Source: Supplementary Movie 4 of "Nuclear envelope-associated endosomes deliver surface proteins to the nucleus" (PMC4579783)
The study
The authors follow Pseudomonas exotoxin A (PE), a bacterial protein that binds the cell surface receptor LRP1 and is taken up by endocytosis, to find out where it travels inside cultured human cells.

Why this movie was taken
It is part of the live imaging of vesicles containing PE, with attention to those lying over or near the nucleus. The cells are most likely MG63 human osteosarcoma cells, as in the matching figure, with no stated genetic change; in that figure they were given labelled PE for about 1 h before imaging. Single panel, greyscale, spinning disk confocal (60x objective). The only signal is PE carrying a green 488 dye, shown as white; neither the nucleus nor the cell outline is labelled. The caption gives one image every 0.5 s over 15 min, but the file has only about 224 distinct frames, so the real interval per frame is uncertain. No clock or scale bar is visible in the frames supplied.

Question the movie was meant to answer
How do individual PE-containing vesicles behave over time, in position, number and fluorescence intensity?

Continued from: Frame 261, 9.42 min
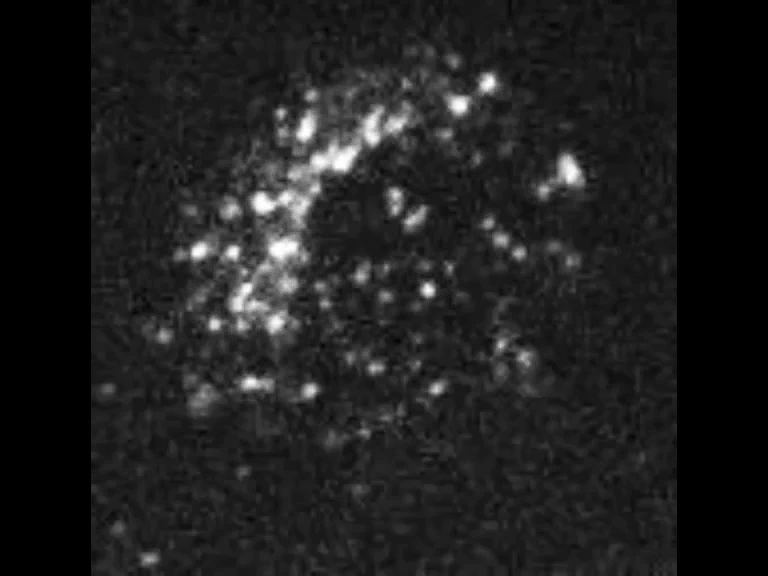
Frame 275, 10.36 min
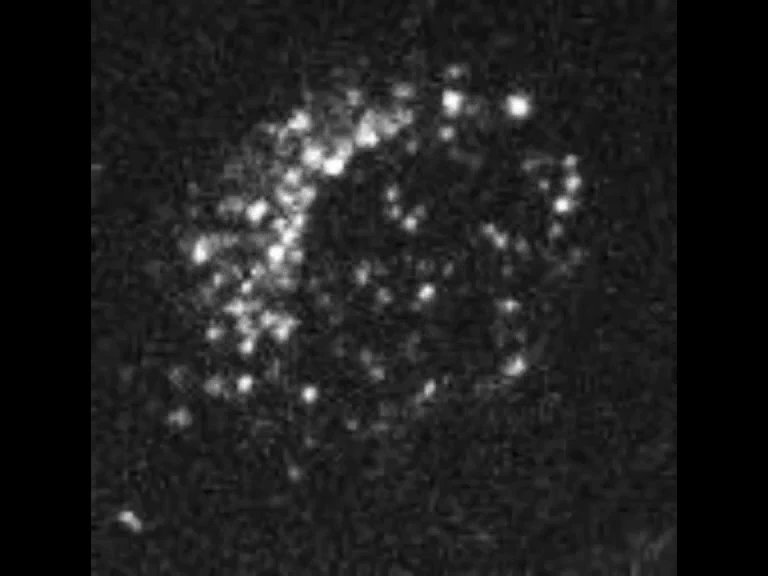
The cell's large toxin-bearing body outside the nuclear-edge file turns out to be a chain of vesicles. It opens into separate lobes by 9.55 min, its members spread by 9.75 min, regroup by 10.02 min, and lie in an arc at 10.36 min. This corrects my suggestion that the remaining body held merged cargo: docking or stacking explains most of its brightness, and loose tethers could keep its members together.

At the crescent's far end, two bright PE vesicles draw together until they touch at 9.89 min, then part. The outer one moves away by 10.36 min while its partner stays near the crescent, which suggests independent transport rather than fusion. Below the crescent, the outermost vesicle dims at 9.75 min, brightens again, and then shifts inward, so that fading was not lasting toxin loss.

Near the lower nuclear edge opposite the crescent, diffuse signal sharpens into a bright body, through gathering or refocusing. The two rods over the oval resolve into dimmer beads without leaving their places; the file's third vesicle also fades, possibly through defocus.

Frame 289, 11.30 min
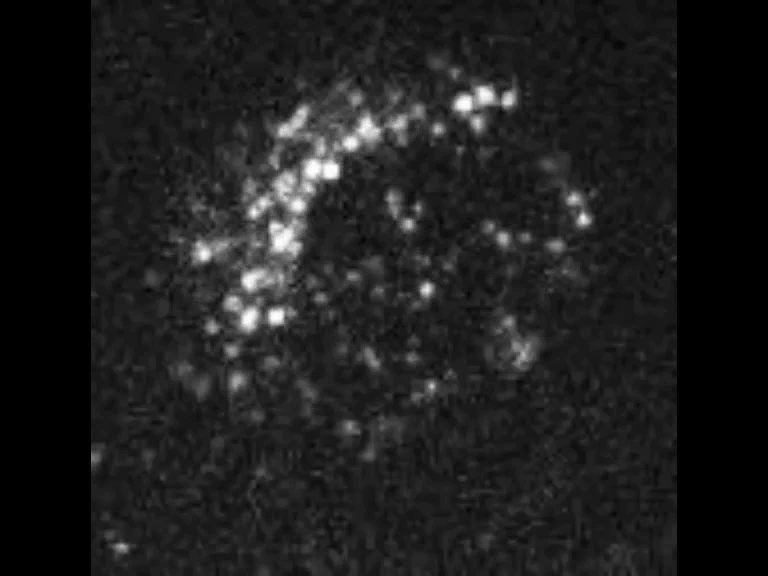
The cell is regathering PE carriers at the crescent's far end, where outward departures give way to convergence. The outer bright vesicle heads back toward its partner by 10.49 min. A smaller vesicle, probably the uppermost of the arc outside the nuclear-edge file, then travels around the nuclear rim and joins them in a row by 10.96 min. They shift against one another, and by 11.30 min they form a tight cluster with another vesicle, still as distinct bodies, so this looks like transport followed by docking rather than fusion.

The arc, having probably lost that member, contracts to a compact body at 10.96 min and reopens as two, which again fits loose tethering. A bright pair on the crescent's inner edge stays side by side throughout, so prolonged contact alone does not produce visible merging.

Below the crescent, a bright vesicle gradually fades and blurs, while the body by the lower nuclear edge spreads into a dim, grainy patch. Defocus or dispersal could explain both, so toxin release is not established. The vesicles over the oval remain confined.

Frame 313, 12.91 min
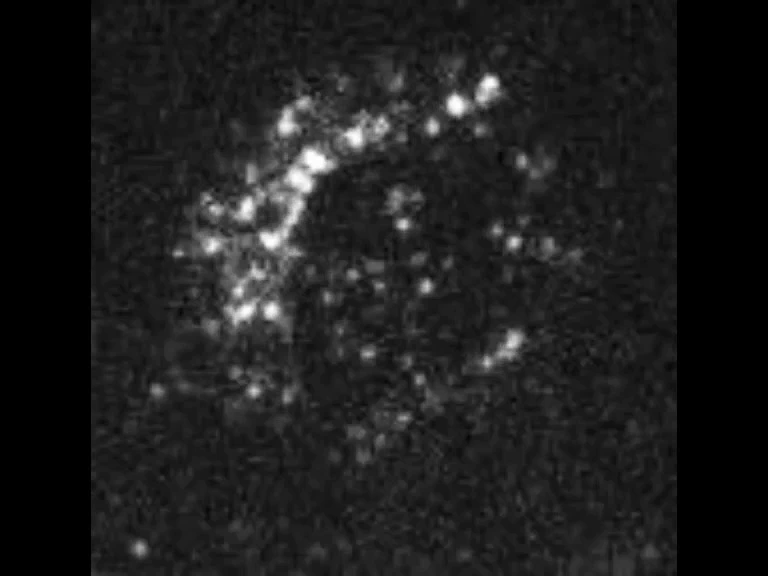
The cell is carrying PE vesicles in coupled groups along the nuclear rim, then letting those groups loosen. At the crescent's far end, the outer two vesicles leave the cluster, form one compact body by 12.11 min as they move around the rim, return by 12.38 min and show two lobes by 12.65 min. Docked carriers sharing one run and reversal explain this better than fusion.

Outside the nuclear-edge file, the pair and its dimmer neighbours string out along the rim by 12.11 min, then fade, so their tether probably released, with defocus contributing. The grainy patch by the lower edge gathers into two bodies by 11.91 min, strings out along the boundary at 12.17 min, and lies there as a bright rod at 12.91 min, which makes lasting toxin release there unlikely.

On the crescent's inner edge, a nearly continuous strand emerges after 12.38 min and persists, either a tubule or vesicles packed on one track. Over the oval, the trio's lowest vesicle stays sharp while its neighbours blur in place. Even that sharp vesicle keeps fading, and total signal over the oval is near half its starting level, with about 70% left elsewhere. Blurring alone therefore does not account for the loss, though a small focus shift could still contribute.

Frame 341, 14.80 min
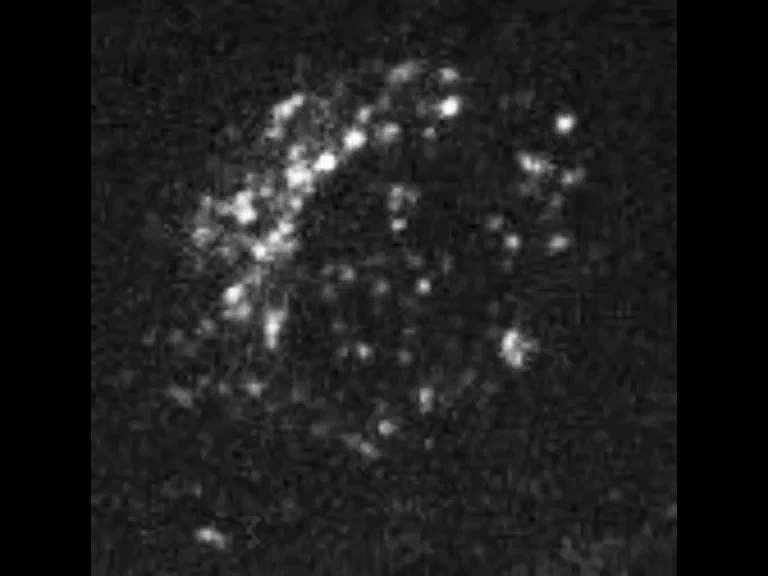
The cell is separating coupled PE carriers at one end of the crescent and coupling others below it. At the crescent's far end, the two-lobed body and its neighbour line up by 13.25 min. One vesicle then leaves and runs around the nuclear rim to a position beyond the file, slowing after 13.86 min, while the remainder moves back and resolves into two. Shared transport therefore did not require fusion.

Below the crescent, a vesicle runs outward until about 14.0 min and returns by 14.13 min, consistent with motor switching. It runs out again at 14.39 min to the side of the outermost vesicle, which has been jittering near one spot. By 14.46 min a single elongated body lies further along and both separate vesicles are gone, so the two have probably docked and moved together.

The crescent's inner strand lasts until about 13.5 min, then breaks into beads, favouring vesicles packed on one track over a stable tubule. The rod by the lower nuclear edge turns and loosens into a grainy cluster, while signal reappears outside the file, so its earlier fading was probably defocus or dispersal. Over the oval, the trio is confined but dimmer still; whether that is release, bleaching or focus is not resolved.

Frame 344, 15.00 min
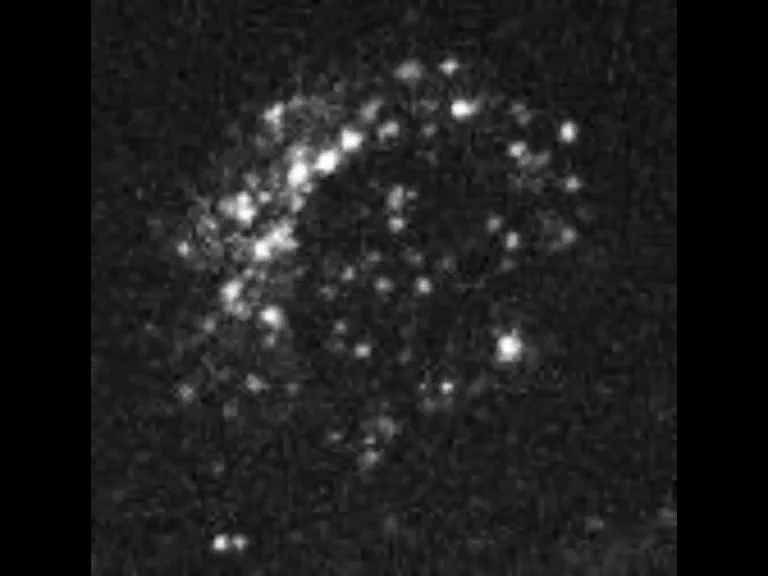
The cell ends the movie still pairing and unpairing its PE carriers. The outermost body below the crescent edges along as one elongated unit, then resolves into two vesicles by 15.00 min. Two vesicles had met there shortly before, so a docked pair coming apart explains this better than fission. The elongated body by the crescent's lower end likewise opens into a bright vesicle and a dimmer one.

Beside the lower nuclear edge, the grainy cluster draws into one compact bright body within about 4 s, through regathering, stacking or refocusing, so its earlier dimness was not permanent toxin loss. Outside the file, a brighter body separates from its dim neighbours, while the vesicle that ran around the rim stays parked.

Over the oval, the trio's upper members blend into a rod without leaving their place. Typical vesicles there keep somewhat over half of their starting signal, against about three quarters outside. Stationary vesicles thus lost more PE signal than the mobile ones, as gradual toxin release would predict, but no diffuse signal builds up beneath them and focus drift is not excluded. The round body below the trio, formed from a pair at about 4.6 min, is still single, making it the best candidate for fusion; the contacts outside mostly reopened.

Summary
The cell holds PE in separate vesicles and moves them by what looks like motor-driven transport. From other work, PE enters through LRP1 and endosomes; this movie begins after that. Times are approximate because the frame interval is uncertain. Vesicles crowd into a crescent beside the dark oval, probably the nucleus, and the crescent persists from 0.00 to 15.00 min while its members rearrange. Outside the oval, carriers run, pause and reverse, as in the out-and-back run near 2.7–3.0 min, consistent with kinesin and dynein alternating; opposed motors alone can produce such runs and reversals (PMC10662051). They also meet repeatedly. The large body outside the nuclear-edge file looked like stepwise fusion at 8.27 min, but opened by 9.42 min and spread by 9.75 min, so it was largely docked or stacked vesicles. From 11.30 to 14.80 min, grouped carriers moved along the nuclear rim and then separated. Vesicles over the oval, including the file just inside its far edge, stayed mostly confined, although the file's uppermost member left toward the crescent by 5.8 min. They also dimmed more than those outside. One pair over the oval merged at about 4.6 min and stayed single, the best candidate for fusion.

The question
The movie answers this partly. Position is clearest: between successive frames a typical vesicle over the oval shifts about a third as far as one in the outer cytoplasm, and outer ones travel, pause and reverse. Number changes in two ways. Grouping and separating alters the apparent count outside (8.27–9.75 min), so fewer spots need not mean fusion. Over the oval, detectable spots fall from about 23 to 17 even after allowing for the dimming seen outside. Fluorescence fluctuates in single bodies: signal by the lower nuclear edge was grainy at 11.30 min, a rod at 12.91 and a compact body at 15.00. Beneath that is a steady trend: typical vesicles over the oval keep somewhat over half their signal and those outside about three quarters. The shared part is probably bleaching; the excess could be PE release, loss of vesicles or focus drift. Bright spots are clipped early on, so exact losses are uncertain. Without a nuclear marker or depth information, the movie cannot show whether PE enters the nucleus.

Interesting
1. A single vesicle below the trio stays within about its own width from 0.00 to 15.00 min. It may sit in a nuclear-envelope fold or be tethered to the nuclear surface; PE puncta lie on the nuclear surface in a lamin-stained cell from the same study. I am confident of the confinement, not its cause. Lamin labelling with fast z-stacks would locate it; LINC-complex disruption would test tethering.

2. Neighbouring vesicles travel together and later separate (11.30–14.80 min). Endosomes may share a run through a tether or contact with another organelle. Confidence is moderate because identities can swap between frames. Two separately dyed PE pulses would distinguish docking from content mixing; ER labelling would test hitchhiking.

3. Confined vesicles over the oval lose more signal than mobile ones, mainly after about 4 min, without a visible diffuse rise. They may discharge PE slowly into a larger compartment, too dilute to see. I am confident of the difference, but only moderately that it is not focus drift. Repeating this as z-stacks with a second, non-released dye in the same vesicles would separate release from focus and bleaching.

